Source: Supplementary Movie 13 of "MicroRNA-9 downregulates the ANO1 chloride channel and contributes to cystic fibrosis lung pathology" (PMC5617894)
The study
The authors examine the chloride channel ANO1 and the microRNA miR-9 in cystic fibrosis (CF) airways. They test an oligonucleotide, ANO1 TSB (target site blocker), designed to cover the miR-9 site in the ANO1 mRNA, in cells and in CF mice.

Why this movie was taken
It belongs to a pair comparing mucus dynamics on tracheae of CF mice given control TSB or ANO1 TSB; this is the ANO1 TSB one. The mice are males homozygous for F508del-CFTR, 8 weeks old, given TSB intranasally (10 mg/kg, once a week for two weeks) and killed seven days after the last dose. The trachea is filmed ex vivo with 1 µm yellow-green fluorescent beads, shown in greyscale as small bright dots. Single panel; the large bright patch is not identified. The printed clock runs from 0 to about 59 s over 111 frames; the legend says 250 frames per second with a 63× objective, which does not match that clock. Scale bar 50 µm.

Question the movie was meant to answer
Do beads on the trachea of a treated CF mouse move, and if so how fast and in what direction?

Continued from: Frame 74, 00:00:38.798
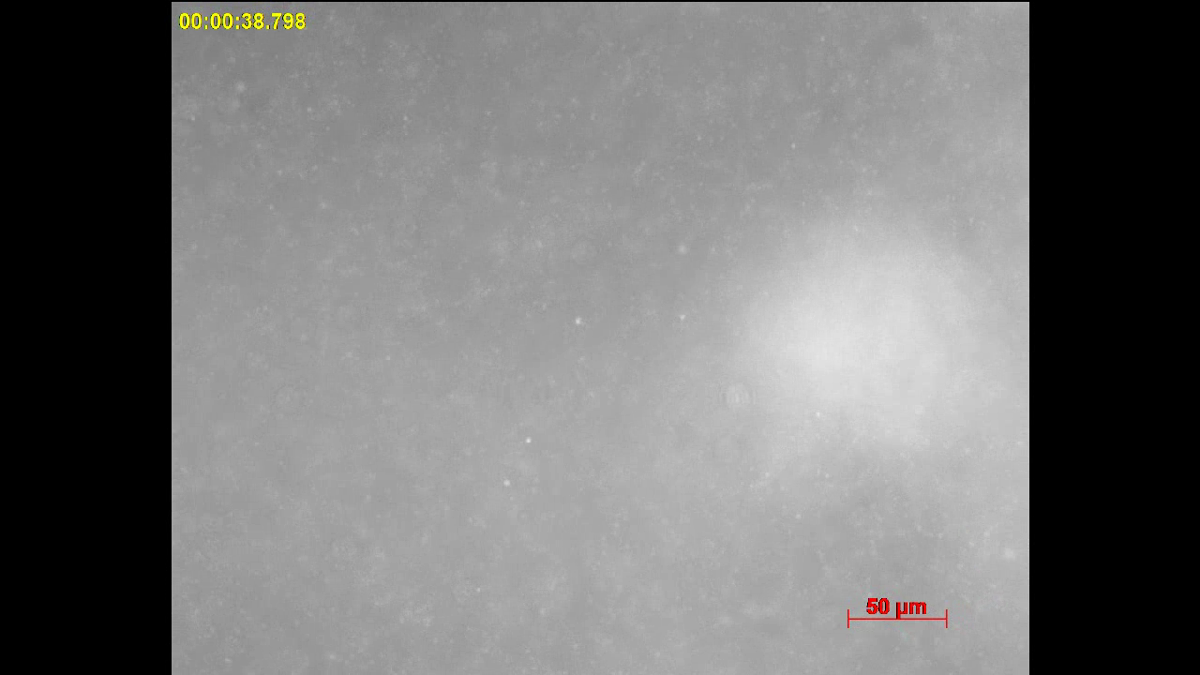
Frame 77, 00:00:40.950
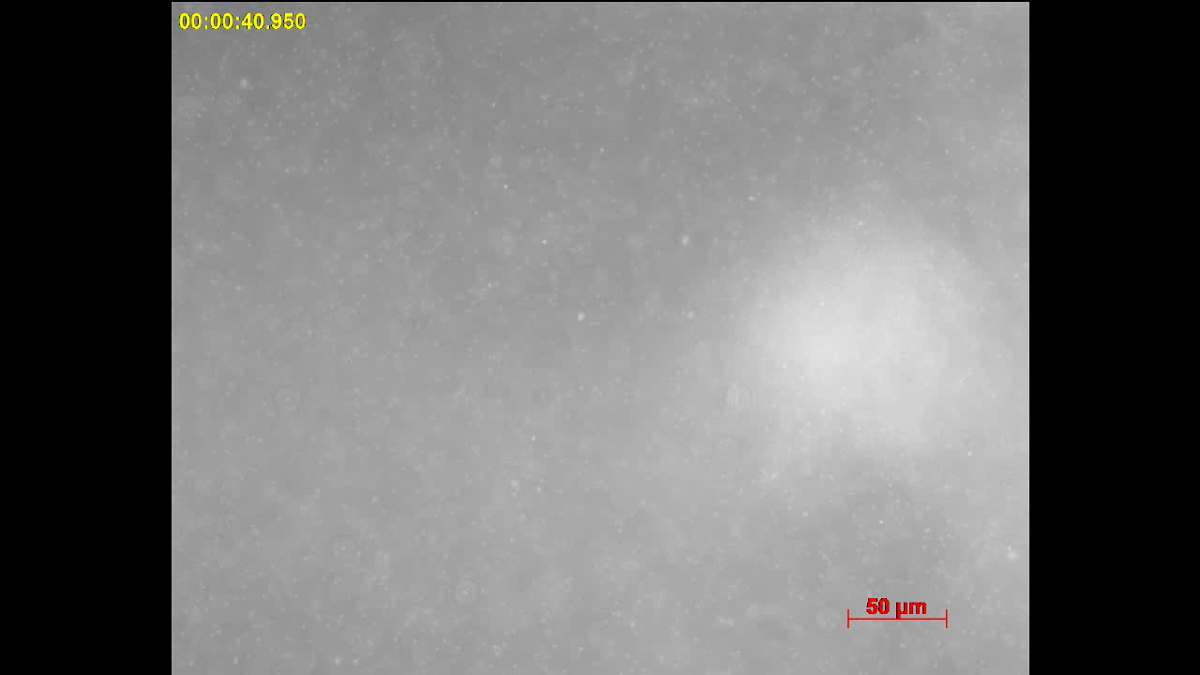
The liquid or mucus over the epithelium keeps drifting, slightly faster than in the last interval. The mid-field bead advances about 2.5 to 3 µm, its neighbour nearer the glow about 4 to 4.5 µm, the blurred bead above that about 5 µm and the two lower beads about 3 to 4 µm, or roughly 1.2 to 2.4 µm/s by the printed clock. Diffusion in water would typically give about 2 µm.

The blurred bead heads mostly toward the upper edge while the sharp one about 35 µm below it heads into the glow. Over longer stretches these two run much more nearly parallel, so most of this contrast is probably diffusion on a shared drift. The broader fan, which turns gradually from the upper to the lower edge of the field, remains, and "toward the glow" describes only part of the flow. Such a gradual turn looks more like one continuous stream than patches of cilia beating in different directions.

A blurred body beyond the glow moves only about 1 µm and may be attached. Fine beads sharpen across the surface again after the whole field briefly brightens, most likely an image-quality change.

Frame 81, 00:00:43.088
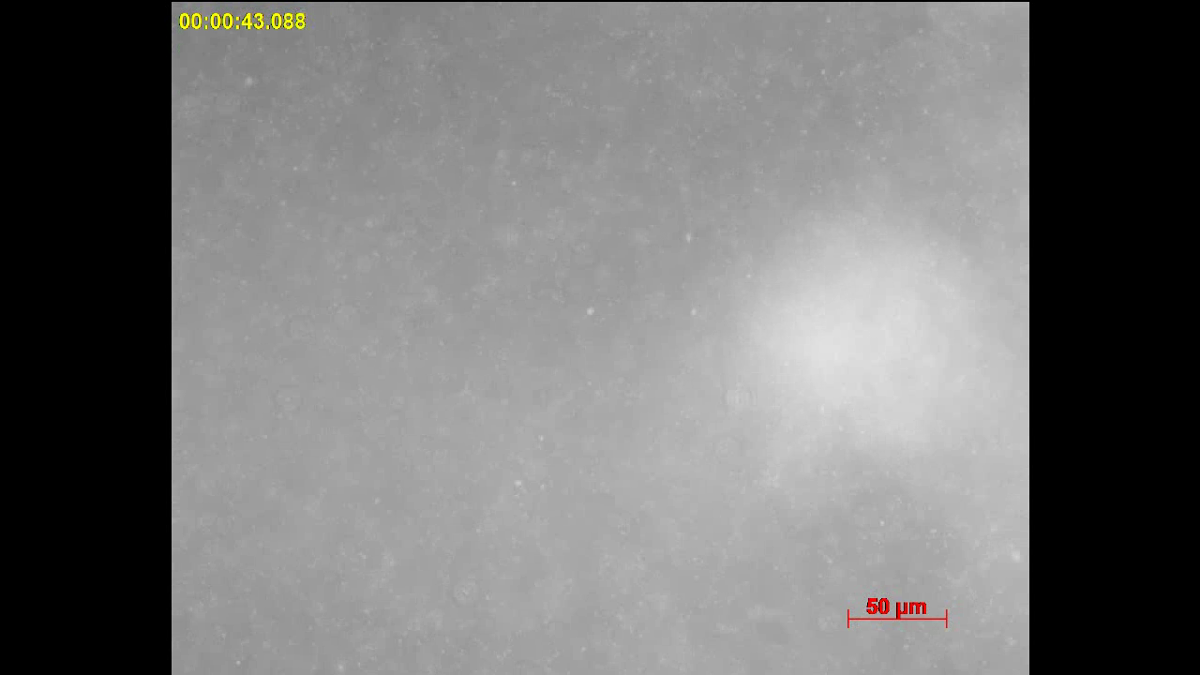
The liquid or mucus over the epithelium keeps drifting in the same fanned pattern, with no net slowing. The mid-field bead advances about 5 to 6 µm in two nearly equal steps, or about 2.6 µm/s by the printed clock, while its sharp neighbour and the blurred bead nearer the glow cover only about 2.5 µm each. That reverses their ranking in the last interval. Summed over both intervals, all three travel about 7 to 8 µm, so much of their short-term speed difference is probably diffusion and position error on a shared drift of about 1.7 µm/s.

The regional pattern is more durable: upper beads advance about 3 to 5 µm, while a bead below the glow barely moves, as in several earlier notes. The blurred body beyond the glow now moves about 3 µm away from it, so it is probably suspended, not attached as I suggested. Neither observation separates ciliary pumping from bath flow.

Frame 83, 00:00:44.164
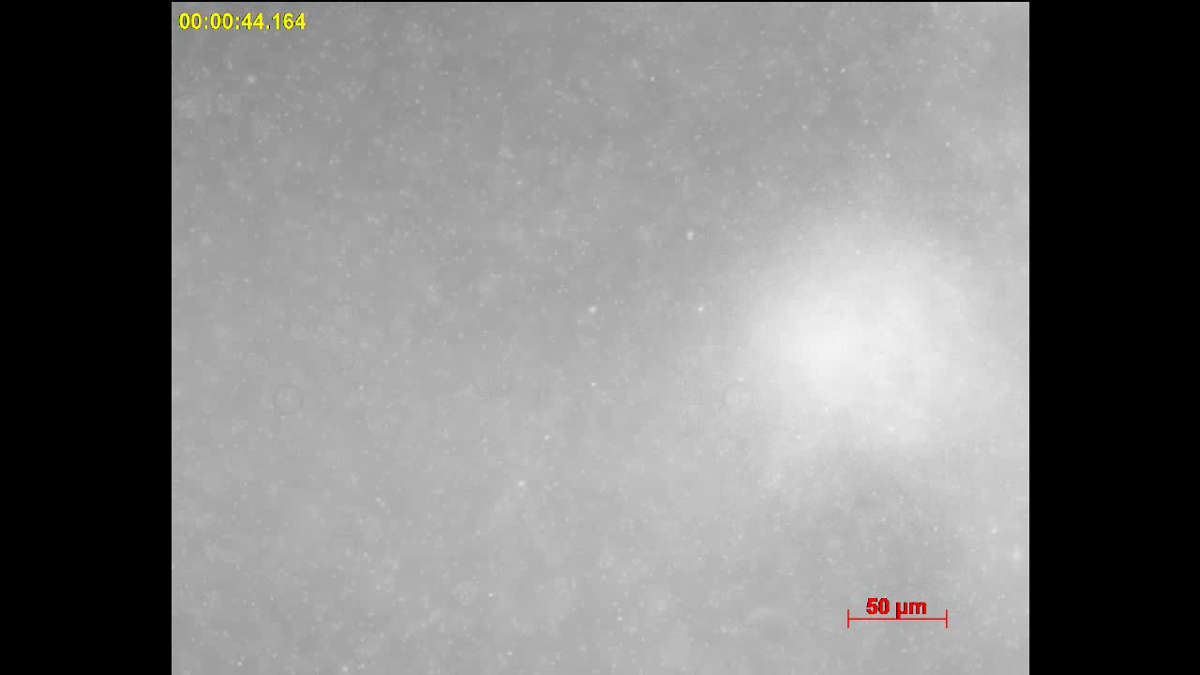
The liquid or mucus over the epithelium makes one more small step in the same fanned drift, without reversal. The mid-field bead and the blurred bead above its neighbour each advance about 1.5 µm, the sharp neighbour nearer the glow about 3.5 µm, and the two lower beads about 1.5 and 3 µm, or roughly 1.4 to 3.3 µm/s by the printed clock. Diffusion in water would typically give about 1.5 µm, so only the headings shared with earlier intervals identify the smaller steps as drift. The mid-field bead and its sharp neighbour swap ranking again, which supports reading their speed differences as noise on a common drift.

The bead below the glow now moves about 3 µm away from it, so that region is slow on average but not stalled. The blurred body beyond the glow hardly moves, leaving its attachment unresolved. Fine beads sharpen as the whole field brightens, so this is probably an imaging change, not new load.

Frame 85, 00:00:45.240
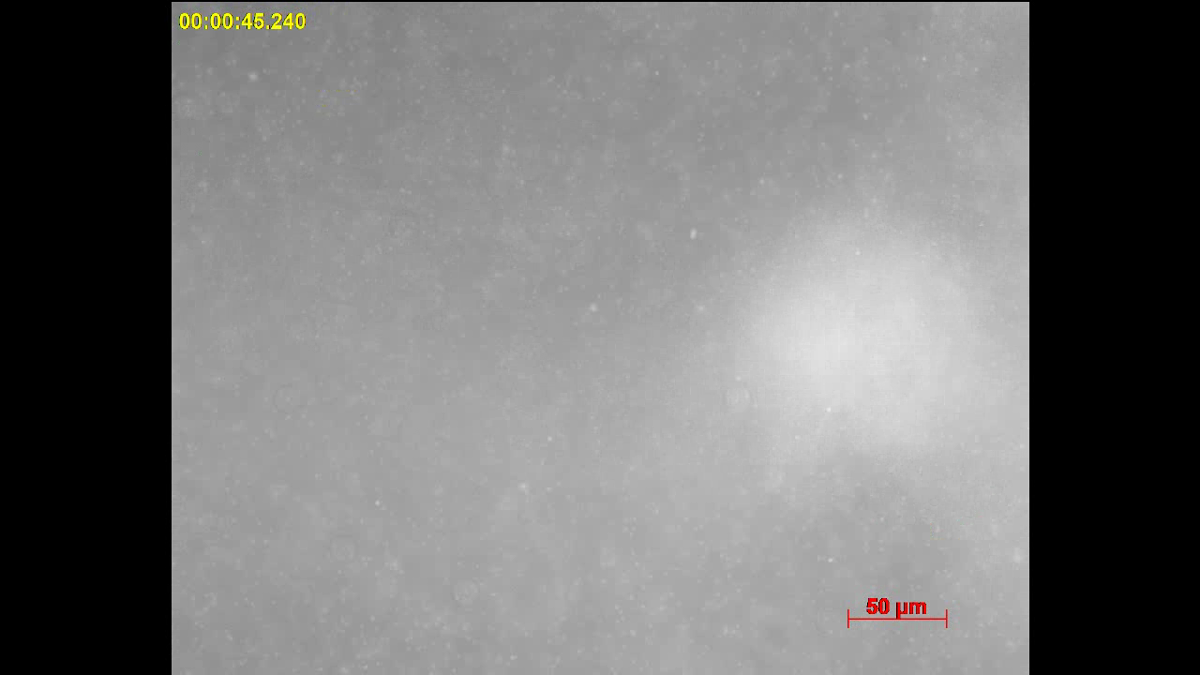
The liquid or mucus over the epithelium probably continues its slow drift, though this single step is barely above what diffusion alone could give (about 1.5 µm in water). The two sharp mid-field beads move only about 1 µm each, the blurred bead and the two lower beads about 1.5 to 2 µm, and an upper bead about 3 µm. The lower and upper beads still veer toward opposite edges, so the fanned pattern persists.

A small sharp spot within the glow does not move measurably, so it may be held on the epithelium or in resistant mucus, although debris in the light path would look the same.

The bead followed below the glow is no longer visible there, and a sharp one lies about 20 µm away. If they were the same bead, it would have jumped to nearly 20 µm/s; given the slow motion there before, a different bead entering focus is more likely. Fine beads fade as the whole field dims, so their loss is not evidence of clearance.

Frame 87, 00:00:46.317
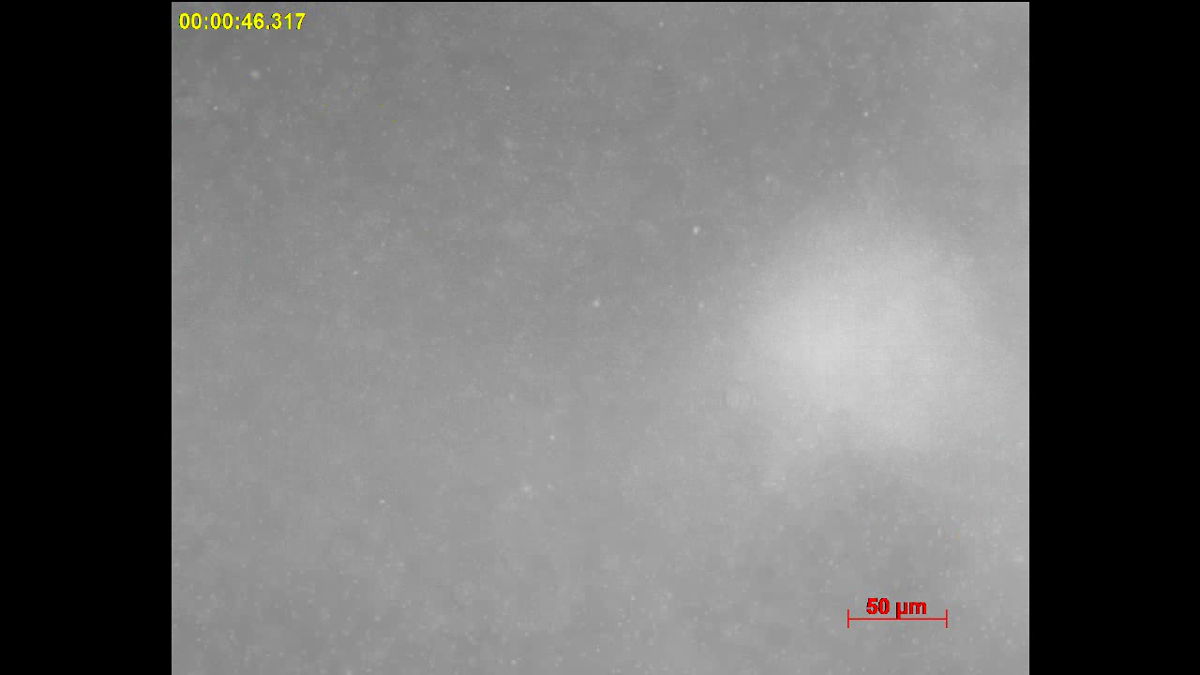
The liquid or mucus over the epithelium keeps drifting in the same fanned pattern, so the weak previous step did not mark a stop. The mid-field bead and the once-blurred bead nearer the glow each advance about 2.5 µm, while the fainter neighbour between the latter and the glow moves only about 1 µm. Three lower beads advance about 1.5 to 2.5 µm and one at the upper edge about 3 µm, or roughly 1 to 3 µm/s by the printed clock. Diffusion alone would give about 1.5 µm, so the shared headings again carry the evidence for drift.

The sharp spot within the glow has vanished while the ring beside the glow stays put. That makes fixed debris in the light path less likely than I suggested, but a bead leaving focus and one released from the surface look alike here. The field has dimmed again as many fine beads fade, so neither its loss nor theirs demonstrates clearance.

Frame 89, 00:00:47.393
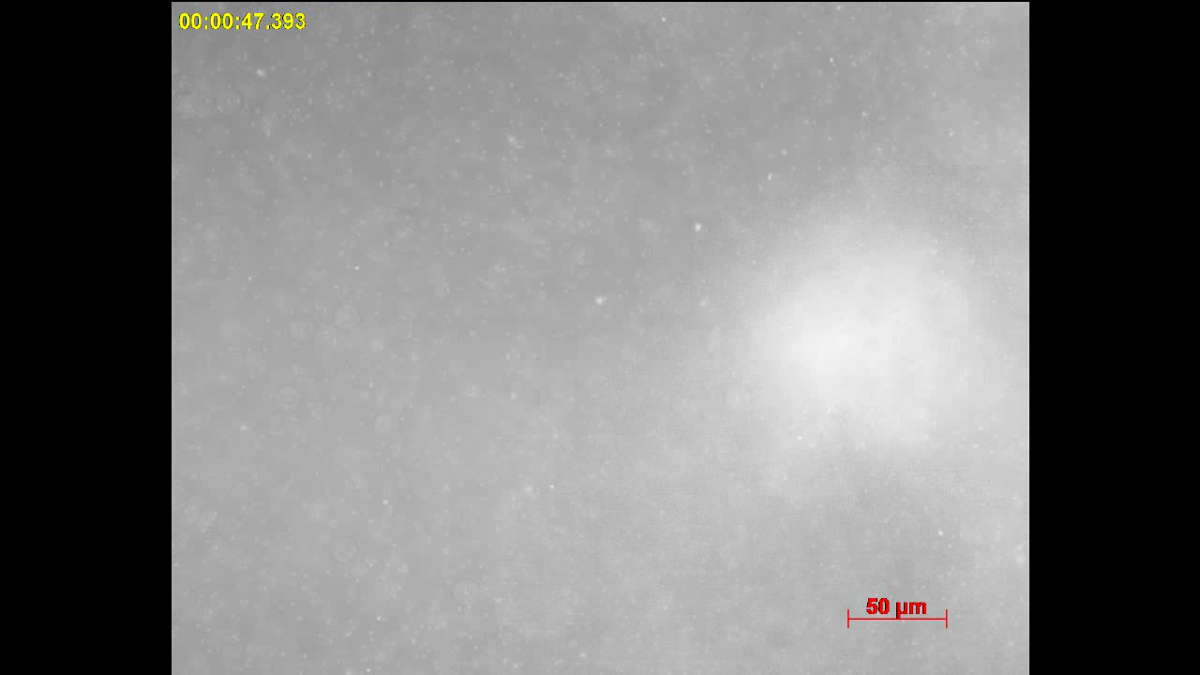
The liquid or mucus over the epithelium keeps up its slow, fanned drift, with no sign of stopping or reversing. The mid-field bead and the faint neighbour beside the glow each advance about 2.5 µm, the once-blurred bead about 2 µm, three lower beads about 1 to 2 µm and one near the upper far edge about 3.5 µm, or roughly 1 to 3 µm/s by the printed clock. The faint neighbour lagged in the last interval and now keeps pace, again as expected for diffusion and position error on a shared drift. A bead beyond the upper edge of the glow hardly moves, so it may be held by mucus or lie in slower liquid, though one short step cannot show this.

A bead below the glow sharpens almost in place, and a sharp spot appears at the glow's lower margin. Because the whole field brightens and fine beads sharpen together, an imaging change is likelier than new load, and the last note's vanished spot may likewise have been lost to image quality, not released.

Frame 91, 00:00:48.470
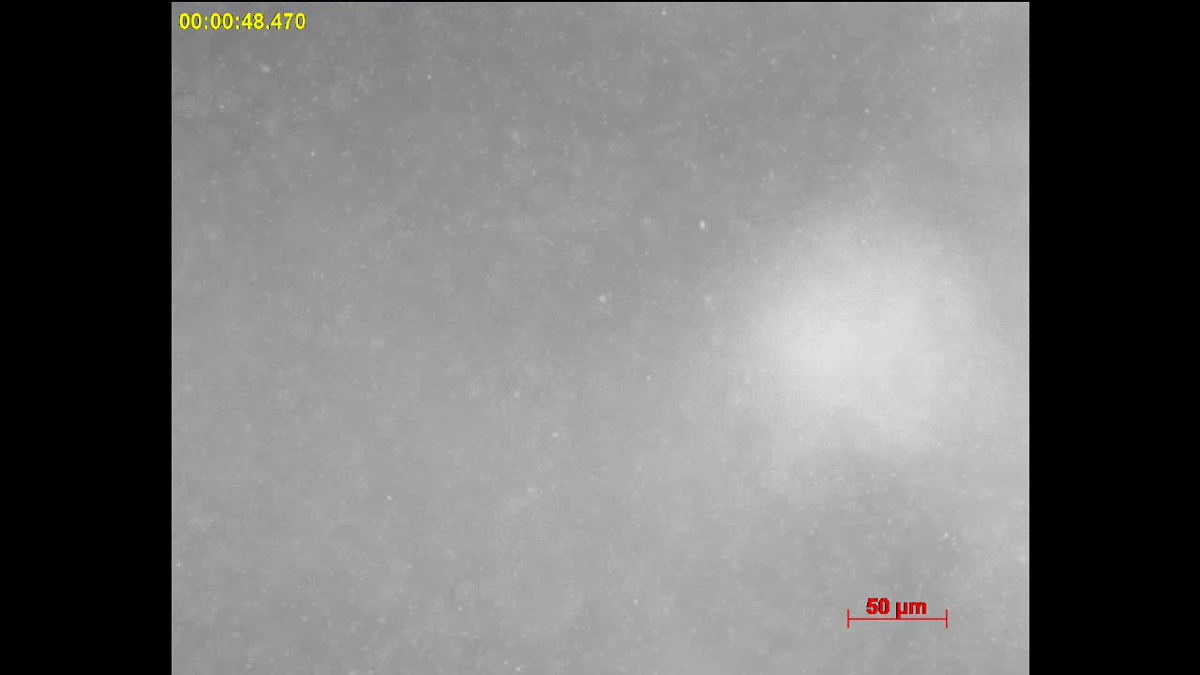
The liquid or mucus over the epithelium keeps drifting at the same slow pace, without stopping or reversing. The mid-field bead advances about 2 µm, the once-blurred bead and the faint neighbour beside the glow about 2.5 to 3 µm, and several beads along the upper field about 1 to 3 µm, or roughly 1 to 3 µm/s by the printed clock. The bead below the glow moves about 3 µm on a heading angled away from those of the upper beads, so the fan persists. A bead in the lower far region veers slightly toward the upper edge, but one step could be skewed by diffusion. Taken together, the fine beads along the lower edge, on the far side as well as nearer the glow, shift toward that edge. The downward branch therefore spans the lower field, with the dividing line lying a little below mid-field, and does not belong to the glow.

The spot that appeared at the glow's lower margin and another sharp lower bead are lost as the whole field dims, so an imaging change remains likelier than clearance. What drives the drift is still unresolved.

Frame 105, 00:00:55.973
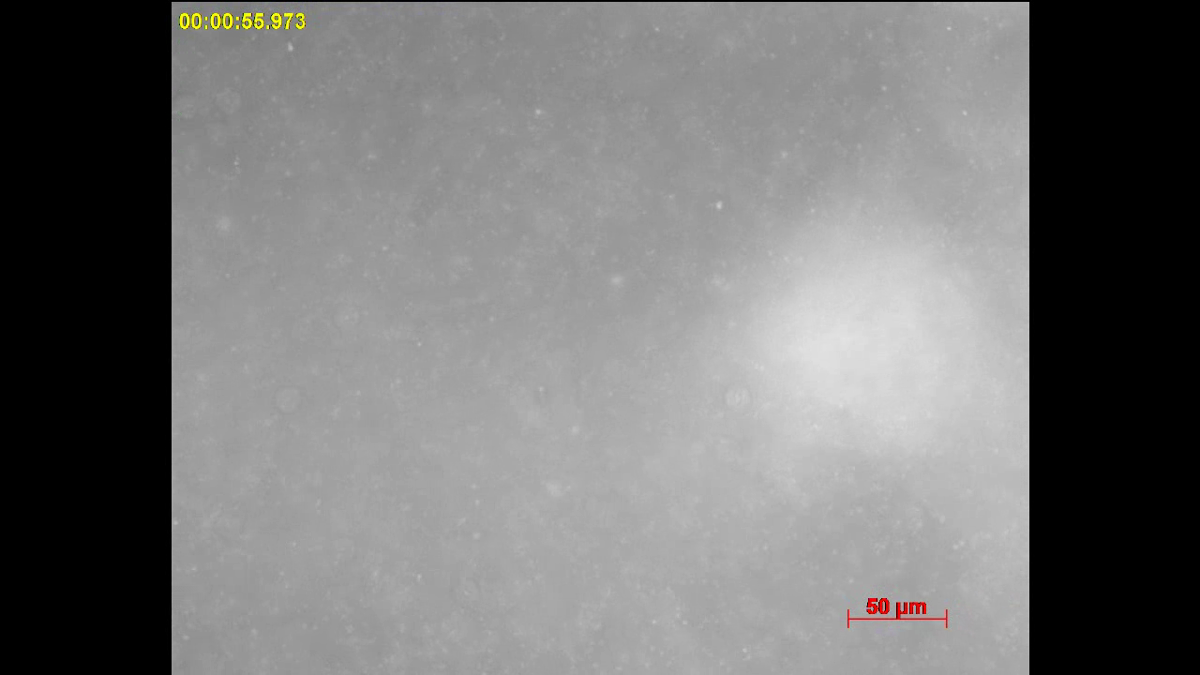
The liquid or mucus over the epithelium sustains its drift, and this longer interval lifts it well above diffusion, which would typically give about 3.5 µm in water. The mid-field bead and the faint neighbour beside the glow advance about 10 to 11.5 µm each and the once-blurred bead about 13 µm, or 1.3 to 1.8 µm/s by the printed clock. Their convergence supports reading their earlier rank swaps as noise. Two beads on the upper far side cover about 17 µm, while one below the glow, probably the same at both times, covers about 7 µm, so the regional gradient persists.

Headings turn gradually from the upper edge, through nearly straight toward the glow a little below mid-field, to the lower edge along the whole lower strip. A far-side lower bead travels about 11 µm, about 4 µm of it toward the lower edge, so the downward branch extends well away from the glow. Such a smooth, field-wide fan is easier to explain by one spreading stream of liquid than by neighbouring patches of cilia with different beat directions.

One upper bead sharpens as the mid-field bead blurs, so they probably lie at different, perhaps changing, depths. Steady transport still does not distinguish ciliary pumping from bath flow.

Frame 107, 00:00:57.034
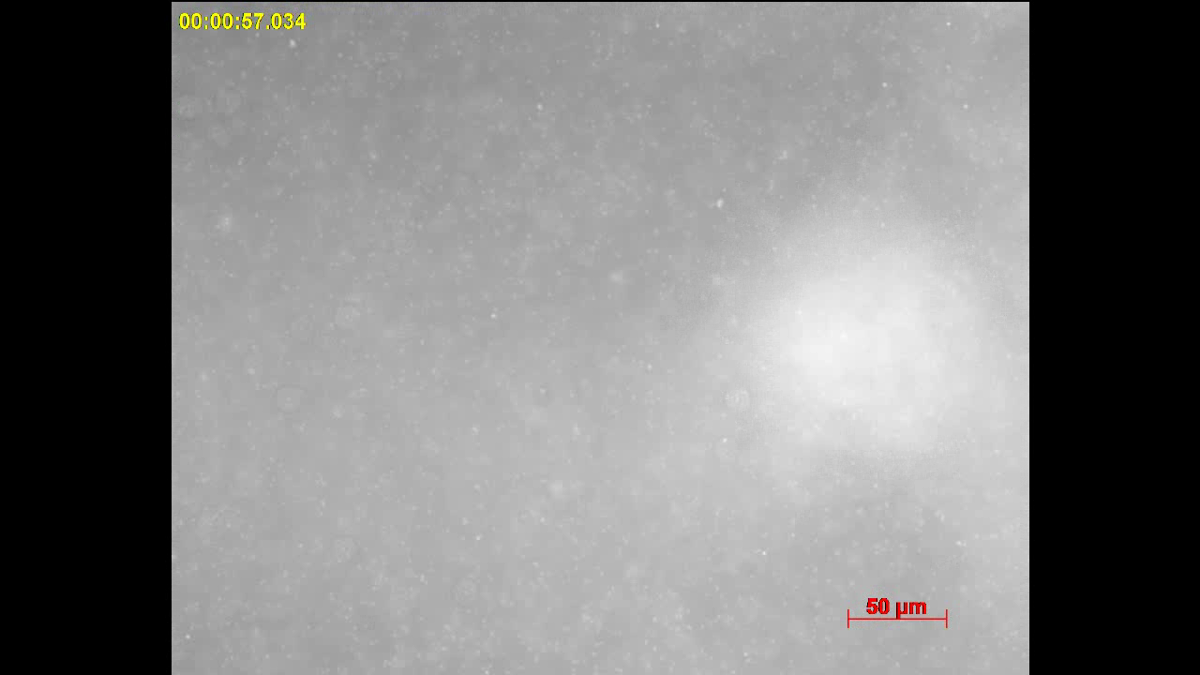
The liquid or mucus over the epithelium makes another small step of the same slow, fanned drift, with no stop or reversal. Beads along the upper edge advance about 2 to 3.5 µm, nearly straight toward that edge, whereas beads between the tissue centre and the glow move only about 1 to 2 µm, or roughly 1 to 3 µm/s overall by the printed clock. Diffusion in water would typically give about 1.5 µm, so the smaller steps count as drift only because their headings continue earlier ones.

Some lower beads, including ones well away from the glow, also edge about 2 µm toward it and slightly toward the lower edge, as the fine beads along the whole lower strip do. This supports a downward branch that spans the lower field.

Fine beads sharpen across the tissue as the field brightens, probably an imaging change and not newly delivered load. The motor remains unresolved.

